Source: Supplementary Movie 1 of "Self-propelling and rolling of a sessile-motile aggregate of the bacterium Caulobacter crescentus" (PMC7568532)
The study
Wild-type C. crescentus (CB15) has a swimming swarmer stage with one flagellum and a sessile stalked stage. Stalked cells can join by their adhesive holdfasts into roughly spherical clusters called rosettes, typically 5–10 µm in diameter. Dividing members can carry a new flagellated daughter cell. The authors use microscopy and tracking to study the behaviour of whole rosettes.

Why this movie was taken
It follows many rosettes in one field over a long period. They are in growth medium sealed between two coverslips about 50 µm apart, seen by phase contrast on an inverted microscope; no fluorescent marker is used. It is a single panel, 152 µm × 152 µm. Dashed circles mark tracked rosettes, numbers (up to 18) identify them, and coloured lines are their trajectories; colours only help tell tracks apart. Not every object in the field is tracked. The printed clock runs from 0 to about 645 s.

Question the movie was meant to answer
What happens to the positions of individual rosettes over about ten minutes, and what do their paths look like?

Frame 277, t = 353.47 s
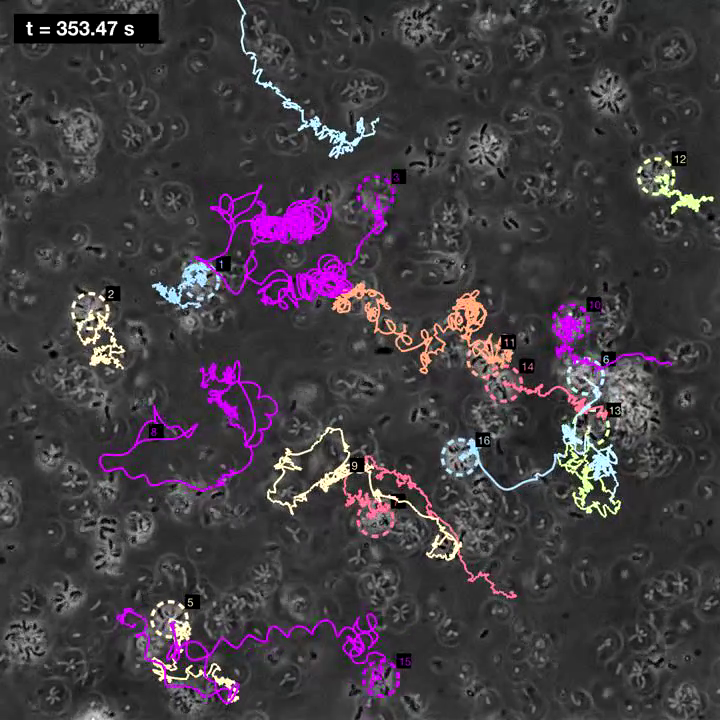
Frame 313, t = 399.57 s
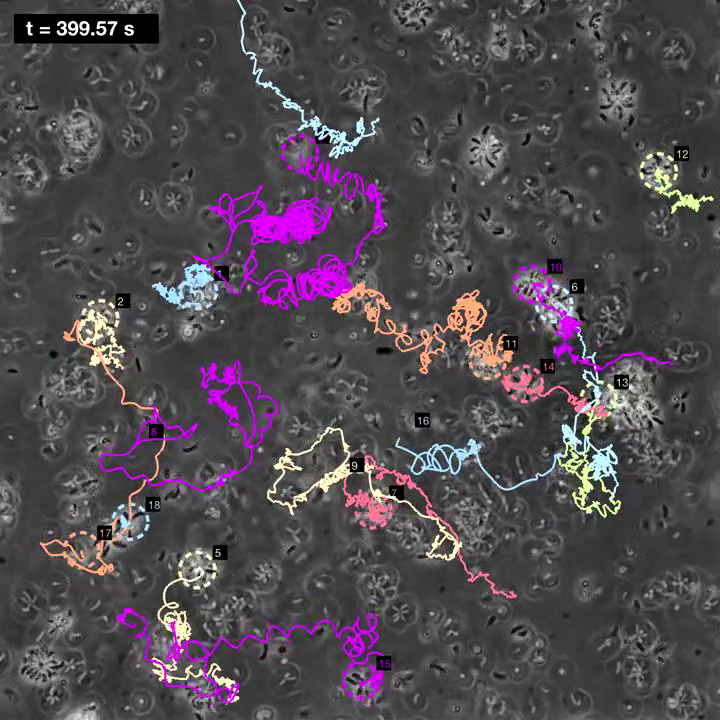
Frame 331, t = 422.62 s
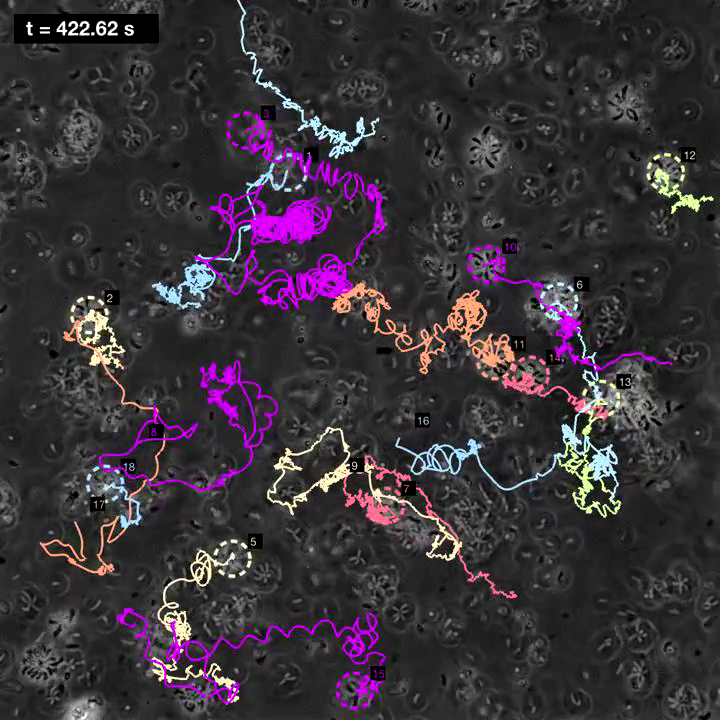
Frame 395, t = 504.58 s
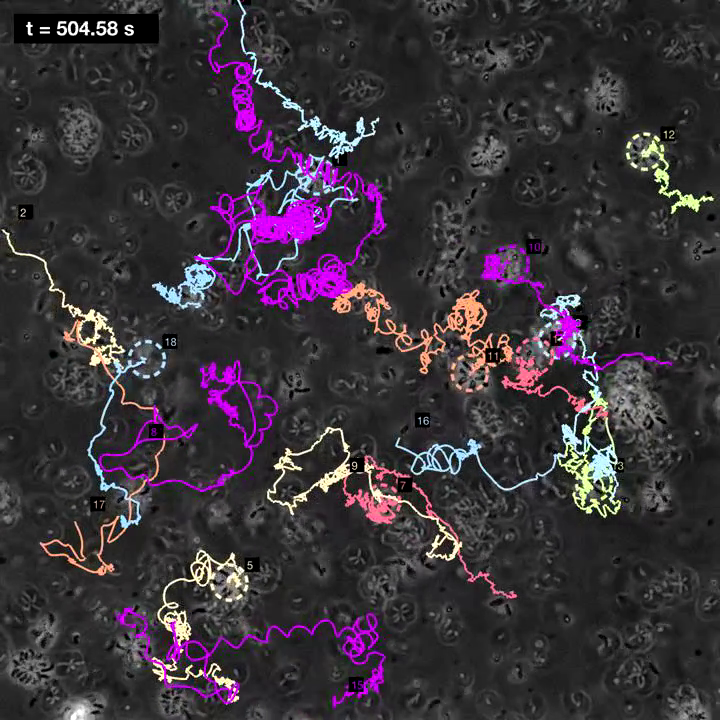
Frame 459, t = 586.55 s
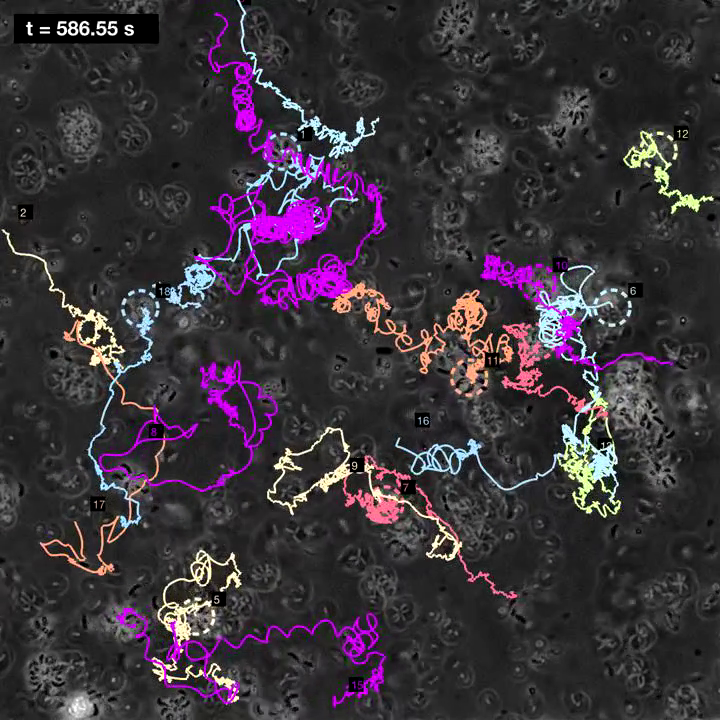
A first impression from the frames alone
Rosette 17's track begins at the position of quiet rosette 2, which later swims off itself. Seen: when rosette 17 first has a trajectory (about 361 to 369 s), its line starts next to or on top of rosette 2, then runs away for tens of micrometres. Rosette 2 stays visible and nearly still, then departs after about 464 s. Inference: a motile subcluster may have broken away from rosette 2 or separated from a touching pair, a possible route for rosette fission or release. It may instead have passed rosette 2 at another depth and been picked up only on reaching focus. The notes treated 17 simply as a new swimmer and did not mention this shared origin.

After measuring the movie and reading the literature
Rosette 17 probably drifted into focus beside rosette 2
In one event, a moving cluster of bacteria was first tracked touching a quiet cluster; the quiet one looked whole before and after, so the mover more likely came into focus there than broke away, although depth was never measured.

The test that would decide this, depth from a z-stack or overlay-free frames at full rate, cannot be run. What follows is one event, 1 of 18 tracks.

Was rosette 17 born from quiet rosette 2? That would be notable, since the authors treat rosettes as rigid bodies held by holdfasts.

Seen. Track 17 begins at frame 279, 356 s, about 7-8 µm centre to centre from rosette 2 after correcting label offsets (raw 7.7-8.8 µm). With radii of about 4 µm, that is edge to edge. They overlap strongly in one frame, 284 (about 4-5 µm), and 17 is gone by 287-288. A real object is under the circle: texture is 0.28-0.52, against 0.085-0.32 before, and 0.26-0.53 for later isolated views of 17.

Seen, against a shared origin. Before the label appears, the place is background crossed by single swimmers, with no lobe on rosette 2 and no gradual rise in the lower-left sector. Rods per full ring of rosette 2 are 8.3-9.3 before and 8.1-9.1 after. Loss of a rosette-sized part should show; loss of one or two rods would not, and the count has no positive control.

Inferred. Arrival from another depth is most likely (70%), a hidden touching rosette next (18%), fission about 7%. Of seven other late-starting tracks, four (11, 12, 15, 18) are on clusters already visible before labelling, so a label is usually not a birth. The other three (13, 14, 16) begin at the clump around rosette 6 and cannot be judged; 16 leaves that clump.

Against my reading. No approach of 17 can be followed. Rosette 2 shifted 3.2-3.6 µm during the encounter, in the top 1% of its quiet displacements (overlapping windows, uncorrected), so contact or flow coupling is possible. Separately, an unlabelled cluster beside the path disappears exactly as circle 17 passes at 287-288; the label may have switched object. The long later path is thus not securely tied to what was seen beside rosette 2.

Rosette 2's own departure begins around 457 s and is clear by 478 s, some 100 s later. It fits the pause-to-motile switching of Supplementary Fig. 13; no causal link to 17 was tested.

Fig. 1b plots this start without comment; Figs 2-4 do not address separation. S2-S4 cannot test it. Five searches found no Caulobacter rosette fission. The shared origin is best treated as a projection and labelling coincidence.

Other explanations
1. A touching but separate rosette, hidden above or below 2, came free (about 18%). For: contact-distance start; 2 displaced during the encounter. Against: no defocused halo or second ring seen beside 2 beforehand.
2. Fission or release of a motile subcluster of 2 (about 7%). For: start place and displacement only. Against: rod count 8.3-9.3 before, 8.1-9.1 after; adjacent space empty; similar circle sizes. The rod count has no positive control for a loss, and the last value (8.1) is the lowest, though it equals the early 8.3.
3. Early segment is a tracking or annotation error (about 5%). Against: rods and texture under the circle.
Identity caveat for any reading: an unlabelled cluster near (110,392) px in frames 275-286 (texture 0.37-0.54) is gone by 289 (0.215), just as circle 17 passes at 287-288. The label may have switched to it, or both left together; I cannot tell.

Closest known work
PMC7568532 (source, opened): nearest known; same movie and track, rosettes alternating between pause and motility. Only the start of 17 beside 2 is uncommented; nothing biological is left as new. PMC5362036 (opened, passages): holdfast cohesion and shedding in C. crescentus mutants; no rosette fission in passages read. PMC5718564 (opened, passages): theory of fragmentation of cell groups including colonial bacteria; not Caulobacter. PMC5765046 (abstract only): podosome rosette fission, unrelated structure. Five searches found no report of Caulobacter rosette fission.

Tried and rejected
Automatic dashed-circle fitting failed (best score below 0.1), so label templates with hand-read offsets were used. A random-start estimate (70-94% of field within 20 px of texture) depends on threshold and includes single cells and overlays; it only shows crowding. Mean brightness jumps at 277 and 280-284, so raw brightness was not used. The unlabelled cluster is not simply rosette 8: a cluster is already present beside circle 8 at 256-260. My first draft listed track 13 as visible before its label; that is only a nearby cluster, so I now count it as ambiguous.

